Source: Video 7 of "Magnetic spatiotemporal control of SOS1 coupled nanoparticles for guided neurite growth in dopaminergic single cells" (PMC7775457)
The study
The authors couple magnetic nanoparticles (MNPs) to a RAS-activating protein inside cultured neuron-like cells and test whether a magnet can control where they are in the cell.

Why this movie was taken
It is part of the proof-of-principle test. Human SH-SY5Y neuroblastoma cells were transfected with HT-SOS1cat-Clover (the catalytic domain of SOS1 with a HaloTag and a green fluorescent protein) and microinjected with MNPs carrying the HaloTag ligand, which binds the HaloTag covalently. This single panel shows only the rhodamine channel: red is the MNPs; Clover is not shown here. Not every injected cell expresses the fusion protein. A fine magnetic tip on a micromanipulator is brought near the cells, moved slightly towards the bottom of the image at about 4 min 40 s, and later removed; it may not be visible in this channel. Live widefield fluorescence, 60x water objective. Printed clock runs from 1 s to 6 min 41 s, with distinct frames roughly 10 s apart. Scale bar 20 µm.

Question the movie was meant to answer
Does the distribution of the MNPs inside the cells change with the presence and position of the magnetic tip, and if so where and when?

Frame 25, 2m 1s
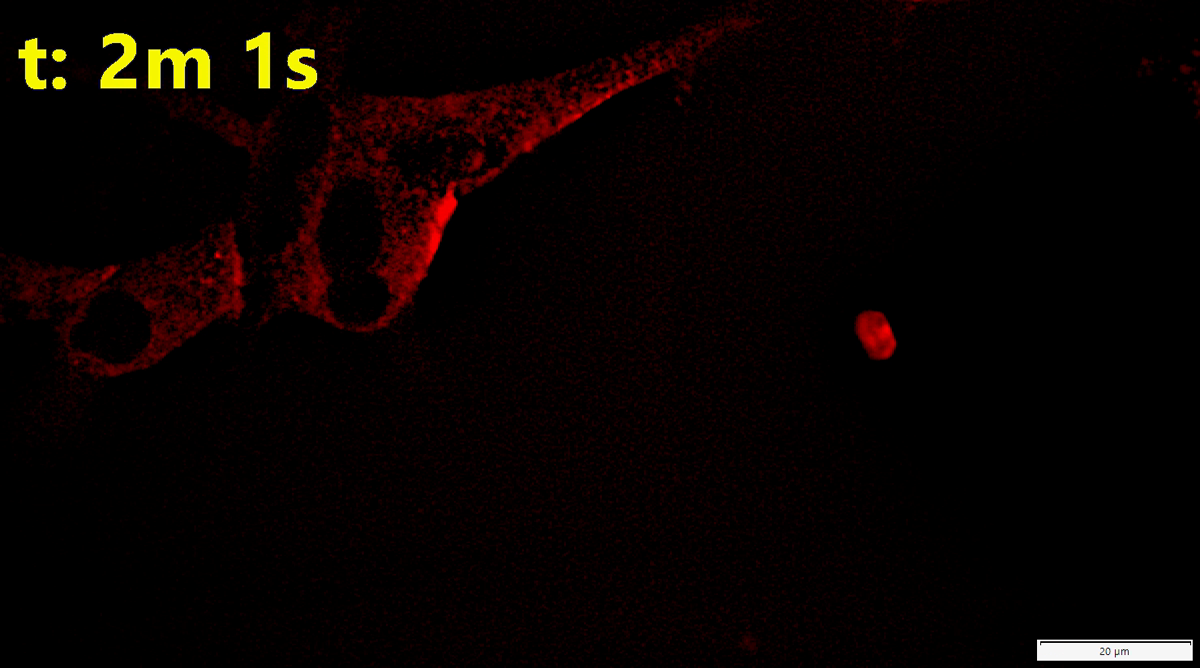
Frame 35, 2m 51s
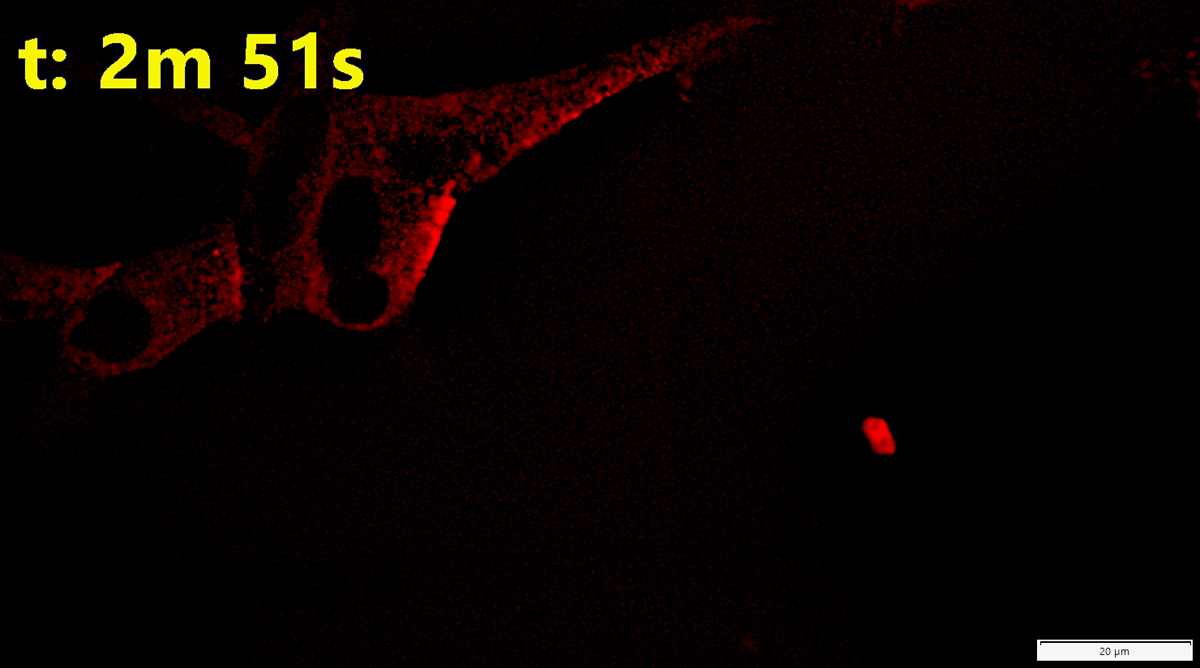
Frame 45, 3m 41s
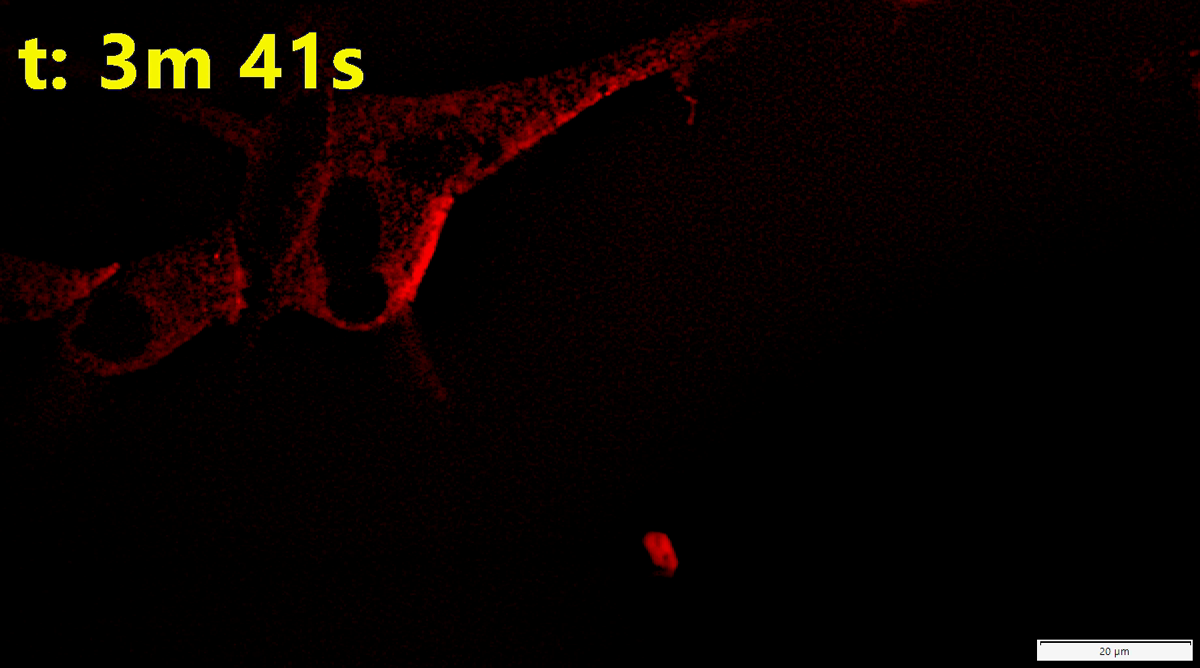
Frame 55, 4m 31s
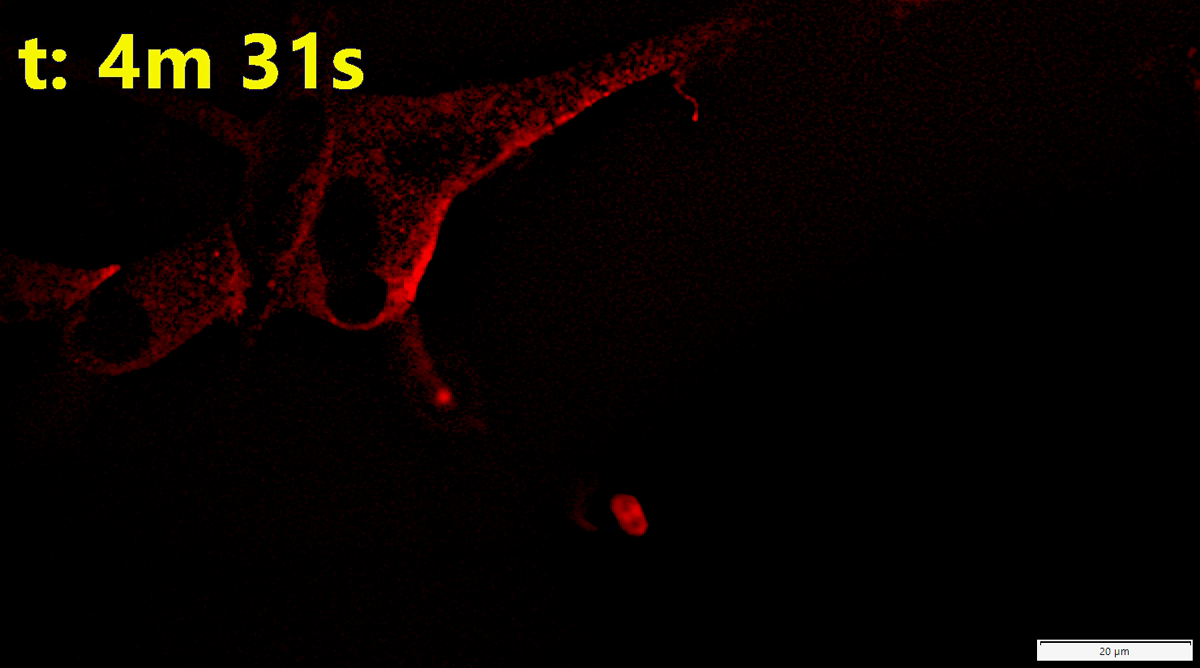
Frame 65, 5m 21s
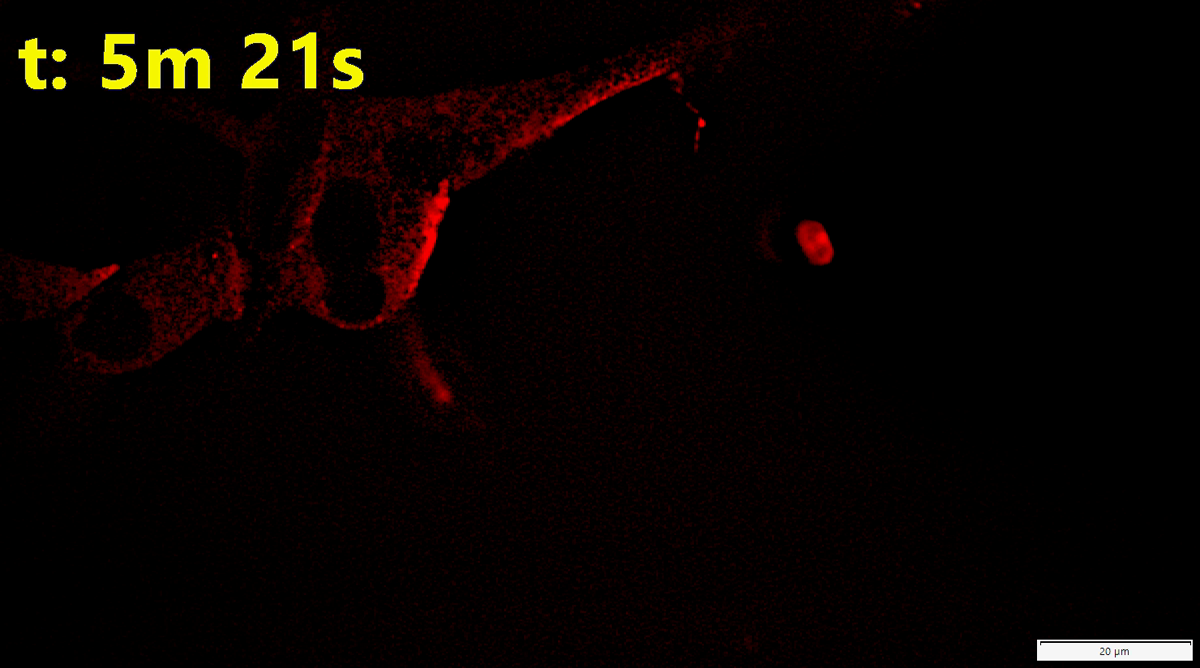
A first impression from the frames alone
A loaded neurite side branch appears to be pulled toward the magnet and to recoil slowly after release. Seen: a short faint stub gains MNP signal from about 1 min 41 s and becomes a curved strand with a terminal bead by 4 min 31-51 s. At 5 min 1-21 s, with the tip nearest, it reaches about 4 µm farther. After the tip leaves, the bead moves back in steps toward the parent process by roughly 4 µm over 70 s, much more than the cell bodies shift. Inference: the MNPs inside exert enough force on the closed end or membrane to bend or stretch a thin branch, which then relaxes viscoelastically. The intended test concerns particle position, so force on the cell's shape would be a separate effect. It could confound later claims that neurite growth or guidance comes from RAS. Filling of a pre-existing fine extension probably explains part of the apparent lengthening.

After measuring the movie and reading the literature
A magnet bends and stretches a particle-filled cell branch
In two of the four cell branches measured, one in the test movie and one in the control movie, a thin branch loaded with magnetic particles was displaced by micrometres when a magnetic tip came near and partly drew back when it left, while the other two branches stayed nearly still.

No movie here has a membrane label or a non-magnetic tip, so the cause of what follows is inferred. The movement itself is seen in 2 of the 4 branches I measured: one of two in the main movie and one of two in the control.

The branch existed before the magnet arrived: both channels show a faint stub in the first frames. Under the magnet it fills, becoming a curved strand ending in a bead by about 4 min 50 s. That is the paper's own result, particles moving into a neurite, in a branch the authors did not discuss.

At 5 min 1 s the tip comes closest. The bead becomes a ring about 2 µm wide and signal appears about 4.5 µm farther out. The parent process stays sharp and the bead is compact 20 s later, so the ring is best read as a bead lifted out of focus. Traced length rises from 6.2 to 10.5 µm. The pull is held for 10 s with an almost motionless tip, which argues against fluid drag. Clover shows the same bend.

After the tip leaves, the bead returns 4.2 µm over 80 s, ten times the cell's drift. Only about 2 µm is shortening, half of it in the first 10 s; the rest is the strand swinging. Nine points do not establish a viscoelastic law.

In the control, whose particles lack the HaloTag ligand, one branch extends and then shortens about 3 µm when the tip is removed. The effect thus occurs without SOS1 binding.

Evidence against a general rule is clear. The neurite the paper analyses, on the same cell and brightly loaded, moves at most 1 µm, and 0.47 µm after release. The control's side spike stays put. Anchoring may differ, but this was not tested.

In the control, a loaded bead is once caught about 11 µm towards the tip. In the next frame most of it has gone and a new ring sits at the still tip, later travelling with it. A torn-off piece is plausible, but Clover shows no ring and a reflection is not excluded.

Fig. 4 pictures the strand but not the time of the pull; Supplementary Fig. 2h shows the control branch and ring, both unmarked. The text read does not mention force on cell shape. Membrane tubes pulled by particle-filled endosomes are already known in PC12 cells (PMC7555211). What remains new is the same kind of pull on an existing branch with cytosolic particles: a caution for claims of purely molecular guidance.

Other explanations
1. Filling of a pre-existing branch of constant shape. Explains the signal gain up to about 4m50s and perhaps part of the added length: Clover hints at a faint extension near x 680, y 128-148 in f11-19 (z 3.1), though not in f41-59 (z 1.0-1.2). It fits the still neurite. It does not explain the out-of-plane bead, the swing, or bead and thread retracting together. About 15% as the whole account; near certain as a part.

2. Fluid drag or contact with the tip. Drag is disfavoured by the held pull with a still tip. Contact from above cannot be excluded in the main movie (bright spot about 15 µm from the bead); in the control the spot is tens of µm away. About 8%.

3. Spontaneous filopodial movement or cell contraction. The parent edge sags about 0.9 µm without recovery, but timing follows the tip in both fields. With one release each, coincidence is not formally excluded. About 7%.

4. Stage focus change or a hollow vesicle as the ring's cause. Neighbours stay sharp, and the ring becomes a compact bead within 10 s. Under 3%.

5. RAS signalling. Movement within 10 s and the same behaviour without HTL argue against it. Under 2%.

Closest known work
Nearest, PMC7555211 (opened at selected passages): magnetic pulling of MNP-filled endosomes in SH-SY5Y and PC12 cells. Several PC12 cells lacking branches each extended one thin membrane tube towards the pillars, with small diameter, 'wave motion' and poor adhesion; other cells retracted processes. Same: internal particles deform thin, weakly adherent processes. Left as new: cytosolic, not endosomal, particles; an existing side branch; lift and recoil within seconds to a minute under a moving tip.

PMC8471295 (opened at selected passages): MNPs in HeLa cells moved by a magnetic tip, with accumulation and relaxation times. Same: tip and release. Different: particle position; nothing on branch shape in passages returned.

Not opened, abstract openings only: PMC9653228 and PMC8072586 (directed or stretch growth), PMC5962660 (review), PMC6689027 (external beads pulling filopodia).

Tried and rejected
Whole-field drift or stage defocus: drift about 0.4 µm, neighbours sharp. Automatic path tracing failed on gaps (10.2 to 1.7 µm), so lengths are hand-read. Brightness as particle load: spoiled by tip shadow and saturation. Simple sliding of the bead along a fixed strand: the distal thread moves with it. Viscoelastic law: fitted, not claimed. The first bead tracking of the other neurite in a check used a window that missed the bead and is discarded for a check. A general claim that all loaded branches are pulled was dropped: 2 of 4 stayed nearly still.

